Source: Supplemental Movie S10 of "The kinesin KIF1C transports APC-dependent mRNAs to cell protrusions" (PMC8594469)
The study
The authors study how a class of mRNAs is localized inside mammalian cells, and whether the kinesin motor protein KIF1C has a part in it. They use RNA and protein imaging in fixed and live human and mouse cells.

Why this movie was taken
It images single mRNAs and single motor proteins together in a live NIH/3T3 mouse fibroblast with no drug or siRNA treatment mentioned. Green is MCP-GFP bound to a reporter mRNA (β-globin coding sequence, 24 MS2 sites, mouse Net1 3'UTR). Red is scFv-mScarletI bound to KIF1C carrying 24 SunTag repeats (KIF1C-STx24). Yellow is overlap of the two colours. Spinning disk confocal, 100x objective, the colours excited one after the other. The large image is the two-colour merge, scale bar 5 µm. The outlined tilted box is magnified at top left as three strips: KIF1C-STx24 (dark spots on pale grey), reporter mRNA (the same), and colour merge, scale bar 1 µm. The printed clock runs from 0 to 12.9 s over 51 frames, about 0.26 s apart; the stated acquisition rate is 7.36 frames per second.

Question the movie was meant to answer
How do the mRNA spots and the KIF1C spots behave over time, and how, if at all, do they relate to each other?

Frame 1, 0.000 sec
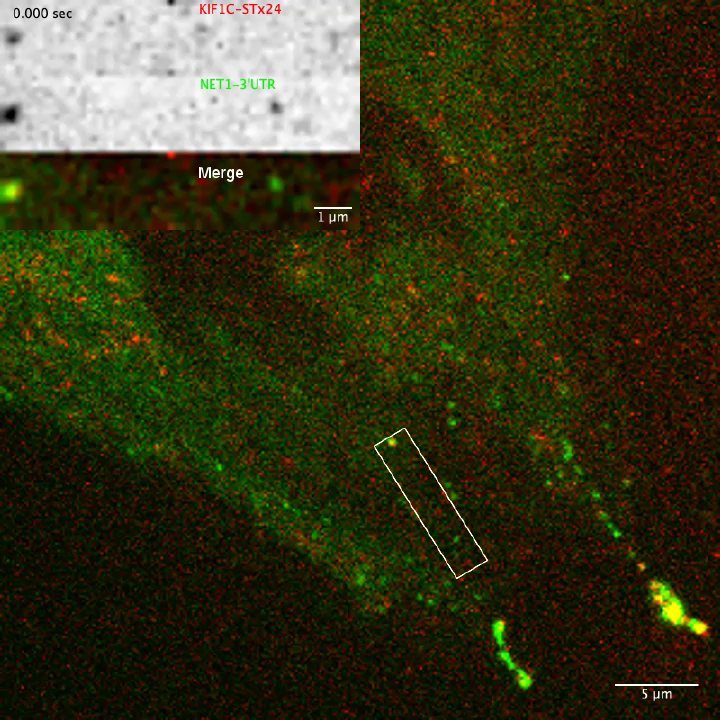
This fibroblast is sorting one mRNA into its protrusions, and the movie asks whether the motor KIF1C travels with it. The Net1 3'UTR is known from other work to send transcripts to protrusions, and KIF1C is a kinesin that walks toward microtubule plus ends, which in fibroblasts mostly point outward to the periphery. If KIF1C carries the mRNA, the two should move together, fast and directionally; if not, overlap should be brief and chance-like.

The destination is already stocked. Reporter mRNA is densely clustered at the tips of two thin protrusions, with smaller mRNA spots strung along the approach to one of them. KIF1C is abundant in that tip's cluster, but the other tip is mostly mRNA, so the motor and mRNA need not accumulate in fixed proportion. In the cell body, many KIF1C spots lack evident mRNA, while the diffuse MCP-GFP is probably mostly coat protein not bound to RNA.

In the boxed region, a bright mRNA spot at the cell-body end coincides with KIF1C, a candidate motor–cargo complex. A dimmer mRNA spot nearer the periphery has no detectable KIF1C. One frame cannot show whether the pair is bound or moving.

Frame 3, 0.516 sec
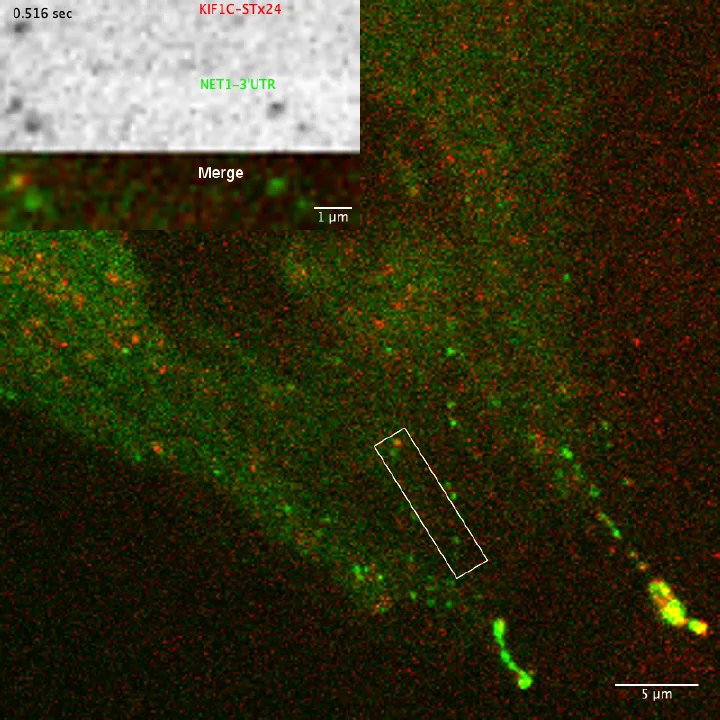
The candidate motor–cargo complex now looks like more than one mRNA. At the cell-body end of the box, the bright mRNA spot stretches and then resolves into two dimmer spots about 0.6 µm apart. KIF1C lies with only one of them, while the other, slightly closer to the periphery, has no detectable motor. Most simply, two mRNA particles were overlapping below the resolution limit and one has drifted off; a shared particle splitting, or a second mRNA arriving from another focal plane, would look similar. The earlier note's single bright mRNA was therefore probably a pair.

The KIF1C–mRNA pair has shifted only a few tenths of a micrometre, which diffusion could also produce, so a directed run is not yet shown. KIF1C fades and reappears nearby, perhaps through motion or focus.

The motor-free mRNA nearer the periphery barely moves, suggesting it is tethered or confined, and both tip clusters hold their positions.

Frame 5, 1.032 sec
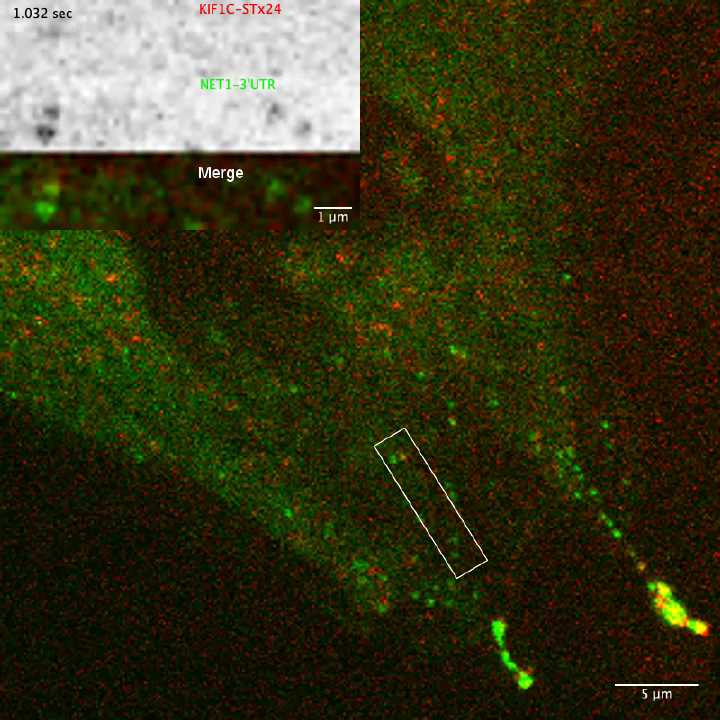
The KIF1C–mRNA pair now looks as though it is being transported. In the box, the mRNA that carried KIF1C advances toward the periphery in two successive steps of roughly 0.5 and 0.4 µm, covering nearly 1 µm in 0.52 s, or about 1.5–2 µm/s. That speed suits a fast kinesin, and diffusion would be less likely to give two similar steps the same way, though two steps are still few. Weak KIF1C signal stays with this mRNA throughout, so the motor is probably travelling with its cargo. Because the colours are taken in turn, a spot this fast can look slightly offset from its partner.

The neighbouring mRNA without detectable KIF1C is a useful contrast: it shifts about 0.3 µm at first, then stops, and the pair draws level and slightly passes it. Its own early shift is small enough for diffusion. The peripheral mRNA spots barely move, and the tip clusters hold their places.

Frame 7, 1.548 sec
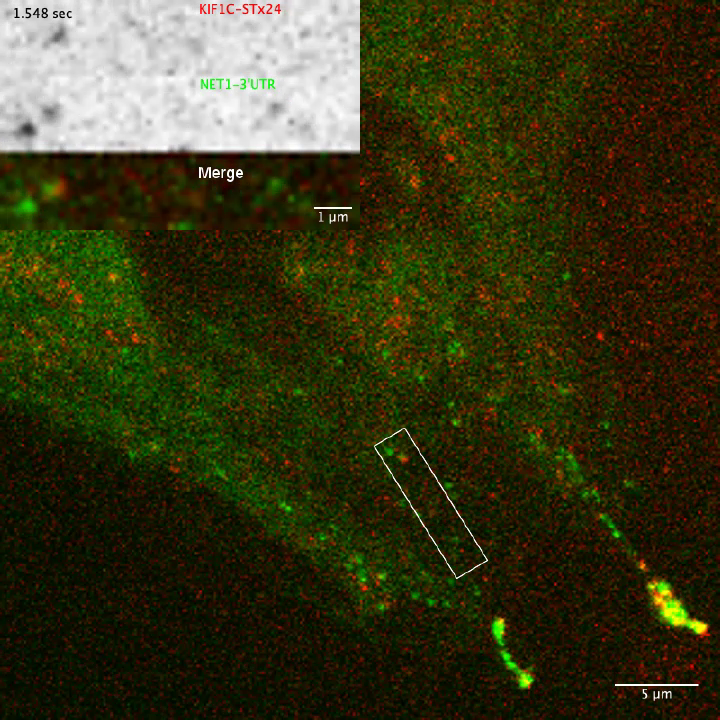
The KIF1C–mRNA pair has paused but stays together. After its advance, the mRNA shifts less than about 0.1 µm along the box over 0.52 s, while KIF1C signal beside it becomes clearer, sitting with it or up to about 0.2 µm toward the periphery. Motion cannot easily have created that small offset in a nearly still spot, but it is near the resolution limit. Continued co-occupancy through movement and pause makes chance overlap less likely. The motor may be stalled, briefly off its microtubule, or held by an obstacle; the frames cannot separate these.

The neighbouring mRNA, still without detectable KIF1C, moves the other way: roughly 0.5 µm back toward the cell body, mostly in the first step. Diffusion or a minus-end motor such as dynein could do this. Because a motor-free mRNA can shift that far, my earlier reading of the pair's advance as transport was too firm. Both tip clusters remain in place.

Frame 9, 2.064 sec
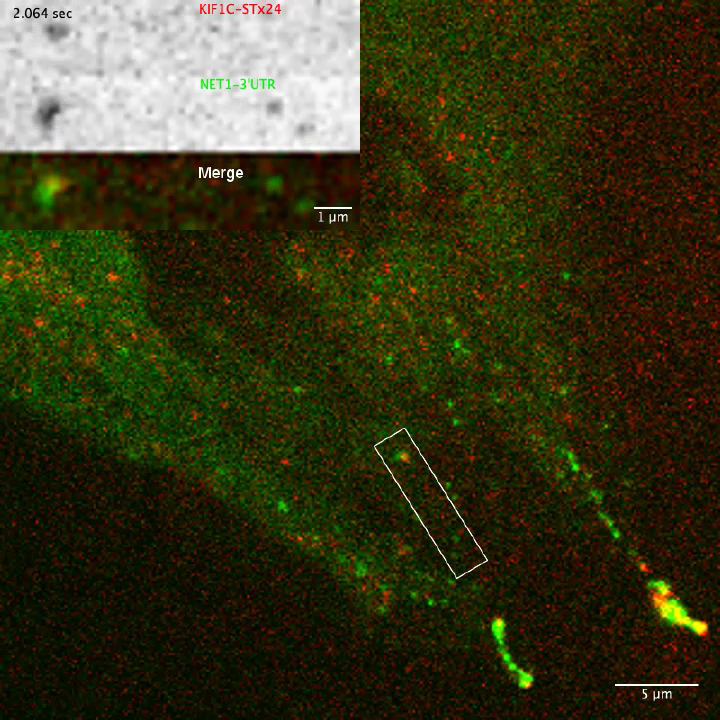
The motor-free mRNA now reverses and comes back to the KIF1C–mRNA pair, which points to wandering rather than transport. It moves roughly 0.35 µm toward the periphery, then less, until the two mRNAs overlap in one elongated spot. This nearly cancels its earlier retreat, so diffusion, perhaps limited by a loose tether, explains it better than the dynein run I offered as an alternative. Steps of this size fit the diffusion reported for mRNPs in other cells.

The pair's mRNA stays paused: it shifts about 0.2 µm outward and partly back, close to localisation error. KIF1C persists through both steps on the outer side of the joined spot, over its own mRNA rather than the newcomer, so the association probably belongs to that particle. Whether the two mRNAs are physically linked or only too close to resolve is unclear.

Two dim mRNAs nearer the periphery, without evident KIF1C, hold position, as do both tip clusters.

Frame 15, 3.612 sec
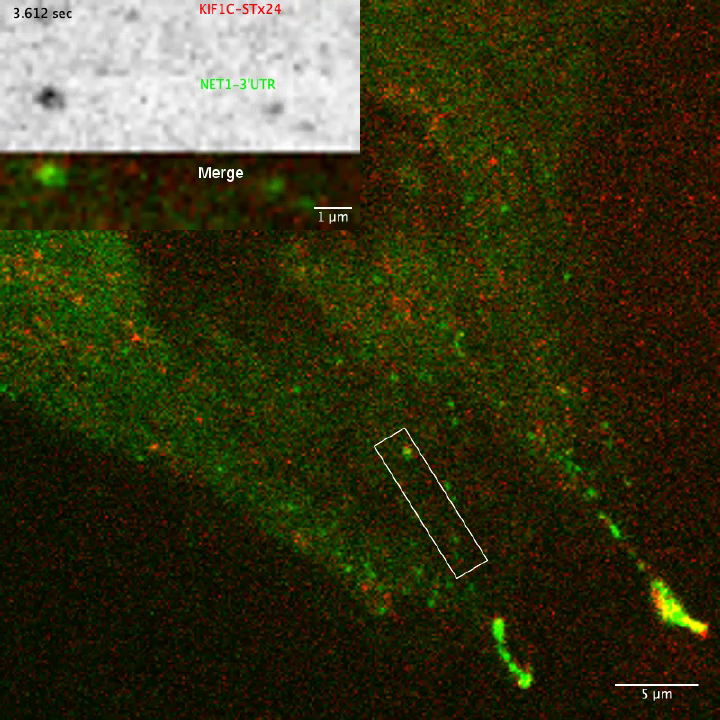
The KIF1C–mRNA assembly stays together but makes no headway toward the periphery, so the pause now exceeds 2 s. Over 1.55 s its mRNA signal jitters by only 0.1–0.2 µm along the box, yet shifts roughly 0.4–0.5 µm across it, mostly in one late step, and KIF1C shifts to the same side. A shared sideways move without outward travel suggests one complex that is loosely tethered or diffusing locally, or whose microtubule has shifted.

The two mRNAs briefly reappear as separate lobes, then merge again, so they remain neighbours, though physical linkage is unproven. KIF1C first coincides with the joined spot, then lies on its lateral, slightly inner side, so it can no longer be assigned to one particle.

Outside the box, another overlapping pair does the opposite. Just short of the KIF1C-rich tip, KIF1C has sat on a stationary mRNA since the start. It now moves about 0.8 µm outward, reaches the edge of the tip cluster by about 3.1 s and is lost against it, while the mRNA stays put at unchanged brightness. Fainter KIF1C is back on that mRNA by 3.6 s. Overlap there did not mean carriage: the motor may have let go, or never have been attached.

The two motor-free peripheral mRNAs in the box and both tip clusters hold position.

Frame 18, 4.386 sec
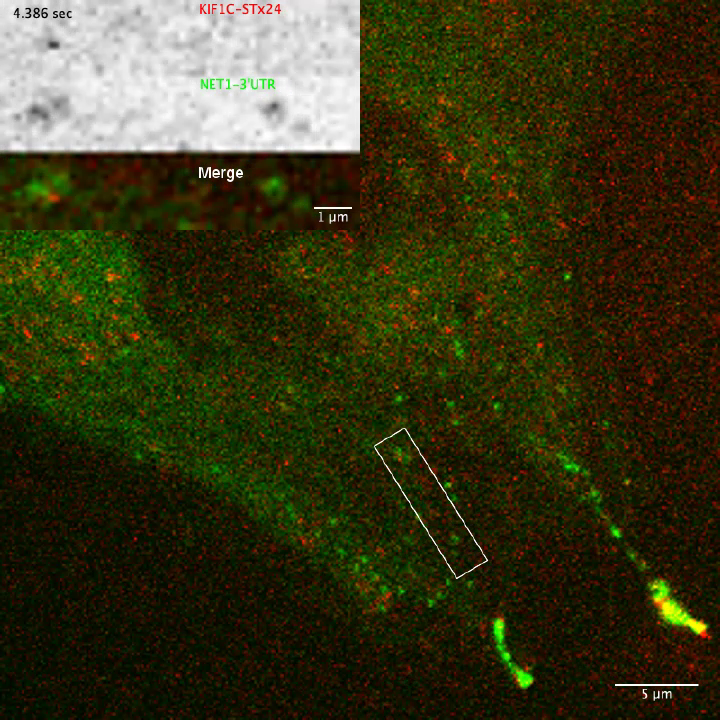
The KIF1C–mRNA assembly swings back across the box instead of advancing, so its earlier sideways shift was local wandering, not the start of a run. KIF1C first coincides with the joined mRNA spot, then lies about 0.3 µm to one side. In the last step the motor and mRNA both move roughly 0.4 µm toward that side, undoing the previous displacement. A loose tether or a swaying microtubule would fit. With no net outward travel since about 1.0 s, the pause exceeds 3 s, longer than I stated earlier.

The mRNA signal also opens again into two dimmer lobes about 0.6 µm apart, supporting two separate particles that stay neighbours. KIF1C appears as one sharp spot between and beside them, about 0.4 µm from each, so it cannot be assigned to either. Sequential imaging may add to that offset, but loose or intermittent binding is also possible.

The motor-free peripheral mRNAs flicker in brightness but keep their positions, as do both tip clusters.

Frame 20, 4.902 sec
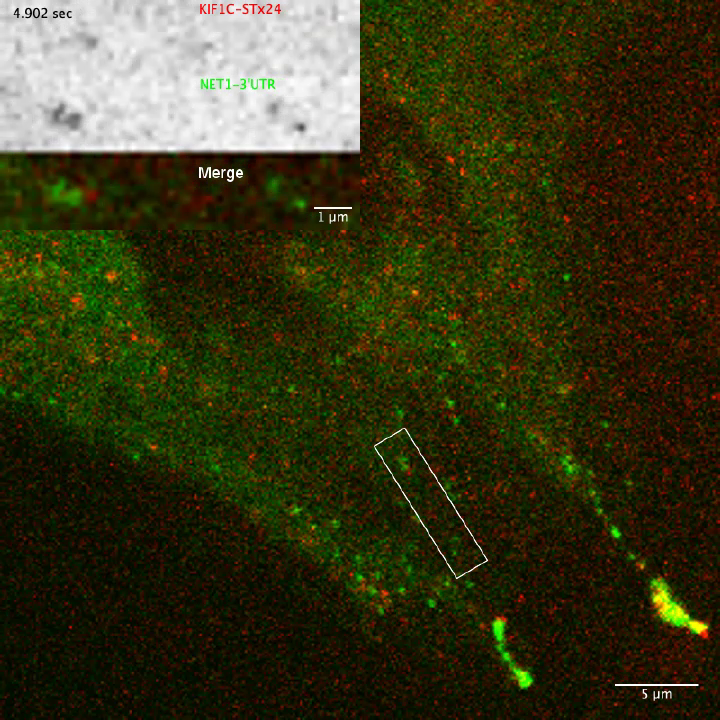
The KIF1C–mRNA assembly starts moving outward again, so the pause of more than 3 s may be ending, with the motor leading. KIF1C advances toward the periphery in two steps of about 0.5 µm each, roughly 1.8 µm/s and close to its earlier pace. Two similar steps in the same direction suggest walking, though local diffusion is still possible.

The mRNA signal follows less evenly. Its two lobes first converge into one compact, bright spot overlapping the inner side of KIF1C, then open again into two, about 0.5 µm apart along the box. KIF1C, now fainter, lies about 0.35 µm ahead of the outer lobe and more than 0.8 µm ahead of the inner one, so if it still holds an mRNA, the outer is the likelier partner. At this speed the delay between the two colours alone could give a gap of about 0.2 µm, so the remainder is close to localisation error. A slack link or early detachment remains possible. Whether the outer mRNA keeps up will help distinguish these.

The motor-free peripheral mRNAs change brightness but not position, and both tip clusters stay put.

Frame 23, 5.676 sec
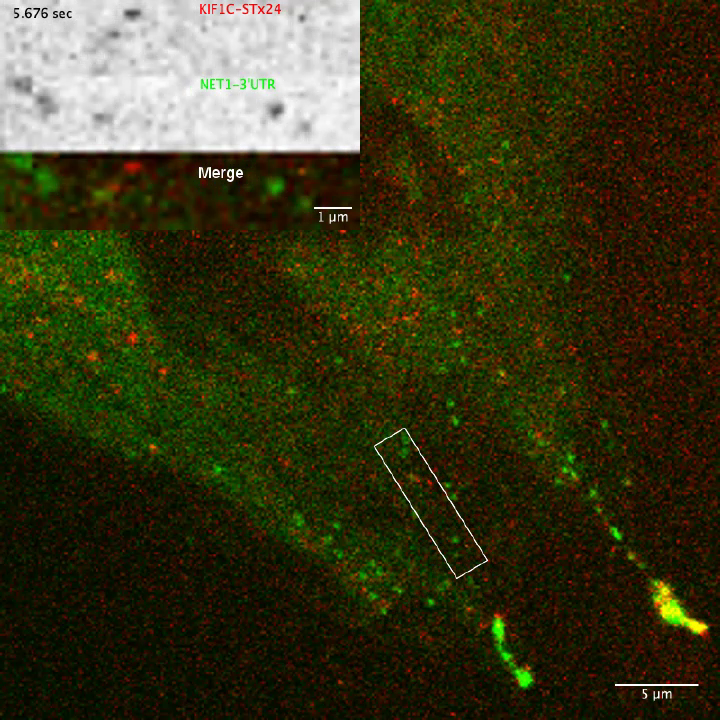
The leading mRNA catches up with KIF1C, which favours a real, if loose, link over a motor that had already let go. The ragged mRNA patch separates into two: the outer mRNA advances about 0.4 µm and coincides with KIF1C, while the other stays behind and drifts about 0.5 µm back toward the cell body. This again suggests two independent particles, with the motor associated with only one.

The outward run does not continue steadily, so the 1.8 µm/s I offered as likely walking was probably too confident. KIF1C gains only about 0.3 µm over the next 0.5 s as its signal sharpens, and the mRNA nearly stops. KIF1C then appears as a bright spot about 1 µm outward and to one side, plus a weaker spot within 0.4 µm of the now dim mRNA. The bright motor may have left its cargo, or another may have arrived from a different focal plane.

Another mRNA, without clear KIF1C, enters from the cell-body end. The motor-free peripheral mRNAs and both tip clusters hold position.

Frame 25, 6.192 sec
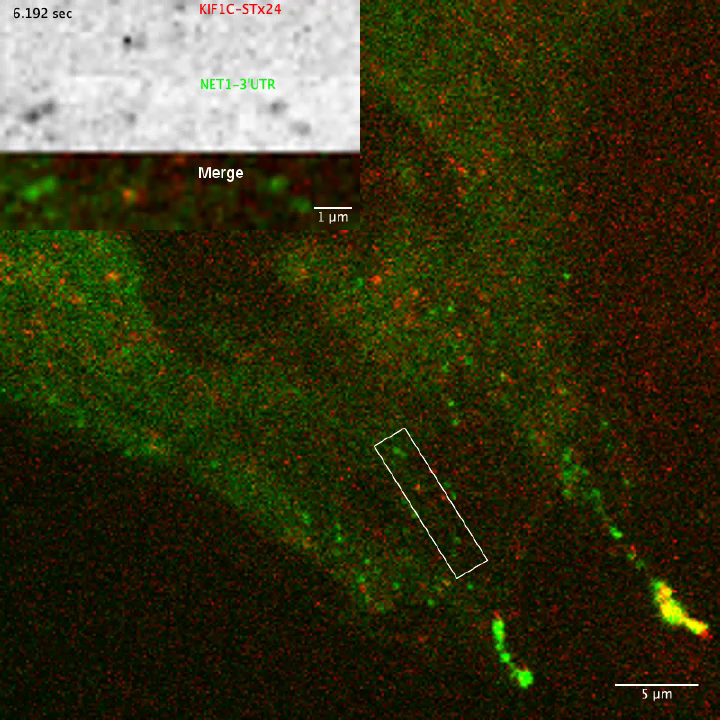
The KIF1C–mRNA complex is moving outward again, now clearly apart from its former neighbour. The dim mRNA advances about 0.45 µm and then 0.3 µm toward the periphery, roughly 1.5 µm/s overall. KIF1C gains about 0.4 µm in the first step but almost nothing in the second, so the mRNA closes the gap until the two overlap within about 0.15 µm. A cargo catching up with a slowing motor fits a flexible link, although sequential imaging adds to the apparent lag.

The brighter, off-axis KIF1C fades from its position while signal beside the mRNA strengthens. My suggestion that it had left this cargo is therefore less likely; it was probably another motor passing through focus, though a sideways move back to the mRNA is possible.

Nearer the cell body, the newcomer settles beside the left-behind mRNA, without evident KIF1C, and neither makes a comparable outward run. The peripheral mRNAs and both tip clusters hold position.

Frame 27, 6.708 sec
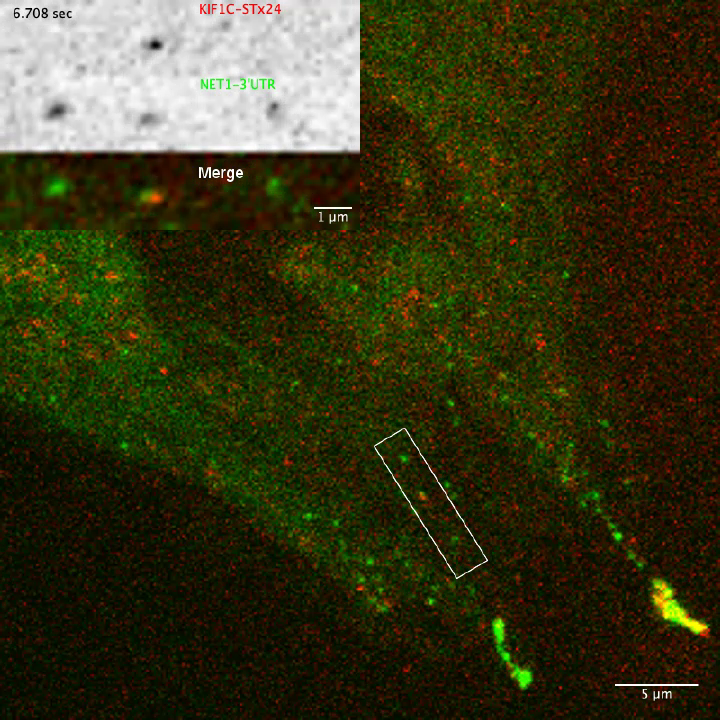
KIF1C and its mRNA keep advancing together, and this is now the best evidence so far for motor-driven transport. KIF1C moves about 0.5 and then 0.25 µm toward the periphery, and its mRNA about 0.3 and then 0.2 µm. With the previous interval, the mRNA has taken four consecutive outward steps, covering roughly 1.2 µm in 1 s. Diffusion would be unlikely to give that sequence, especially with a motor alongside. The steps are shrinking, so the complex may be slowing toward another pause.

KIF1C moves from level with the mRNA, or just behind it, to about 0.2 µm ahead. That is near the resolution limit and partly expected from taking the colours in turn, so it does not prove that the motor is pulling from the front.

The two left-behind mRNAs, without evident KIF1C, close into one bright spot. The inner one probably drifted about 0.5 µm onto its neighbour, but the joined spot then moves little. The nearest peripheral mRNA and both tip clusters stay in place.

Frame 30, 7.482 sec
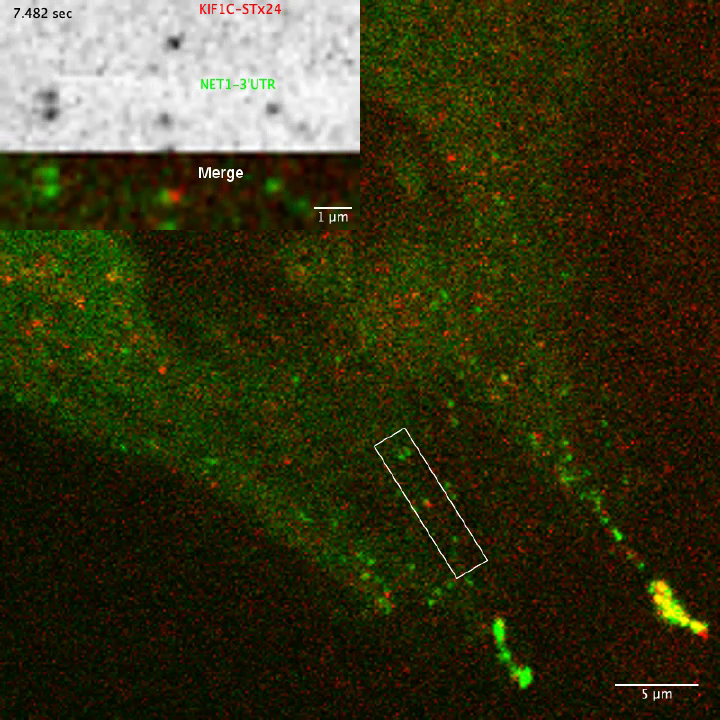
The KIF1C–mRNA complex keeps heading outward but slows, as the shrinking steps suggested. Its mRNA gains only about 0.4 µm toward the periphery in 0.77 s, in steps that dwindle from roughly 0.2 µm to below 0.1 µm, so the last are within localisation error. KIF1C advances about 0.5 µm, mostly in the final step: its signal dims and spreads, then sharpens directly over the mRNA, and ends about 0.2 µm ahead. This repeated closing and opening fits a motor on a flexible link, though the sequential colours contribute. Since about 5.7 s the pair has kept company for well over 1 µm without a clear reversal, which favours transport with variable speed, perhaps from obstacles or brief detachment.

The two left-behind mRNAs, still without clear KIF1C, separate again, opening about 0.5 µm apart across the box and drifting slightly inward. Their overlap was therefore probably proximity rather than stable joining. The motor-free peripheral mRNAs and both tip clusters hold position.

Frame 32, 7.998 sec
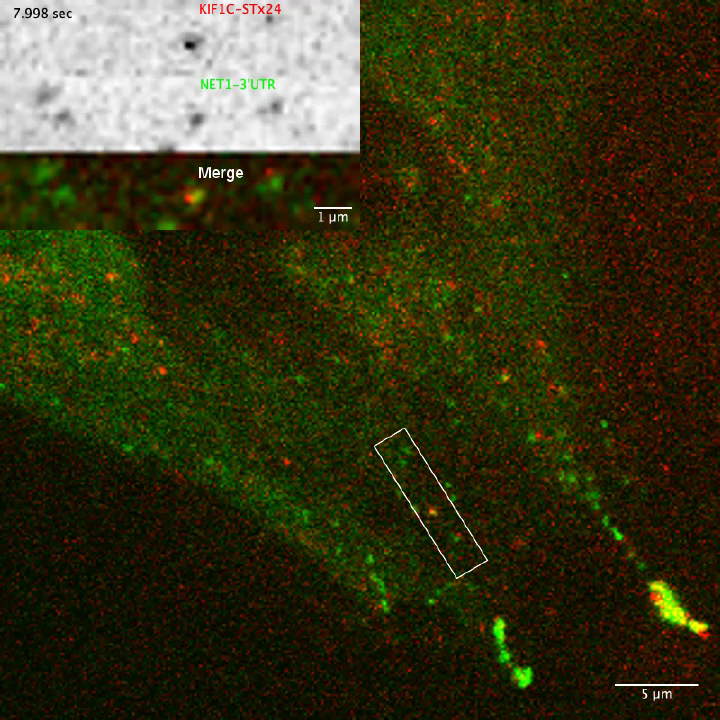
The KIF1C–mRNA complex speeds up again, so the slowing I noted was a brief lull within a longer outward run. Its mRNA advances about 0.5 and then 0.35 µm toward the periphery, roughly 1.6 µm/s and close to its earlier fast phases. KIF1C gains about 0.4 µm in the first step and almost nothing in the second, while its signal stays strong.

The mRNA therefore goes from about 0.25 µm behind the motor to about 0.2 µm ahead of it. Taking the colours in a fixed order should not reverse the offset during outward travel, so a flexible link or localisation error is more likely. My earlier picture of the motor leading its cargo should not be taken as a fixed arrangement.

The two left-behind mRNAs, still without clear KIF1C, dim and drift about 0.8 µm apart as the outer one moves some 0.35 µm outward, well short of the complex. The nearest peripheral mRNA and both tip clusters hold position.

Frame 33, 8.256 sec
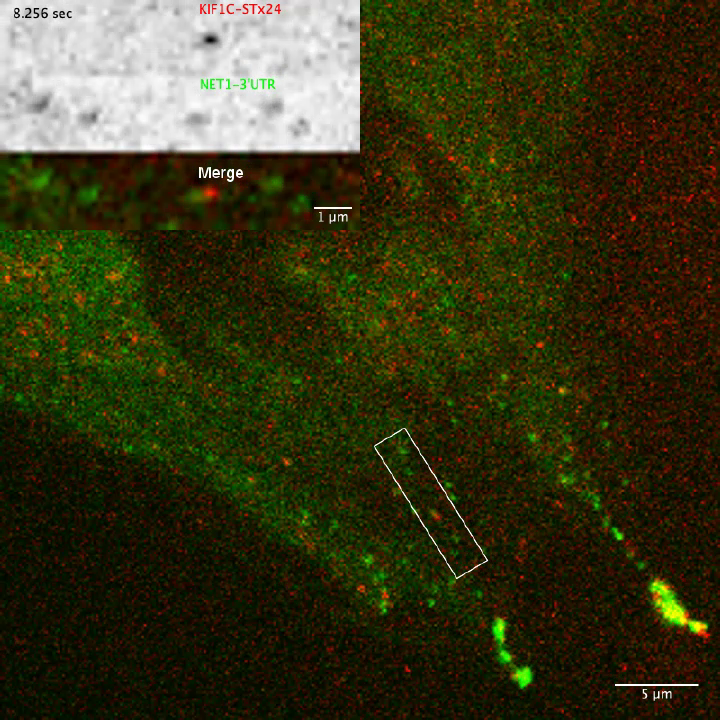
KIF1C steps ahead while its mRNA stalls, so the pair is stretched rather than moving as a rigid unit. KIF1C gains about 0.5–0.6 µm toward the periphery in 0.26 s, roughly 2 µm/s, while the mRNA's centre barely moves. The mRNA dims and spreads along the box, its outer edge still touching the motor. The offset flips from mRNA about 0.2 µm ahead to motor about 0.4 µm ahead. A flexible link or a motor starting to detach would both fit, with sequential imaging adding some error; earlier gaps like this closed again, so a link is more likely.

The outer of the two left-behind mRNAs, still without evident KIF1C, moves about 0.7 µm outward, probably by diffusion or with an undetected motor. One large outward step therefore cannot by itself identify KIF1C transport; the sustained joint travel is the stronger evidence. The nearest peripheral mRNA and both tip clusters hold position.

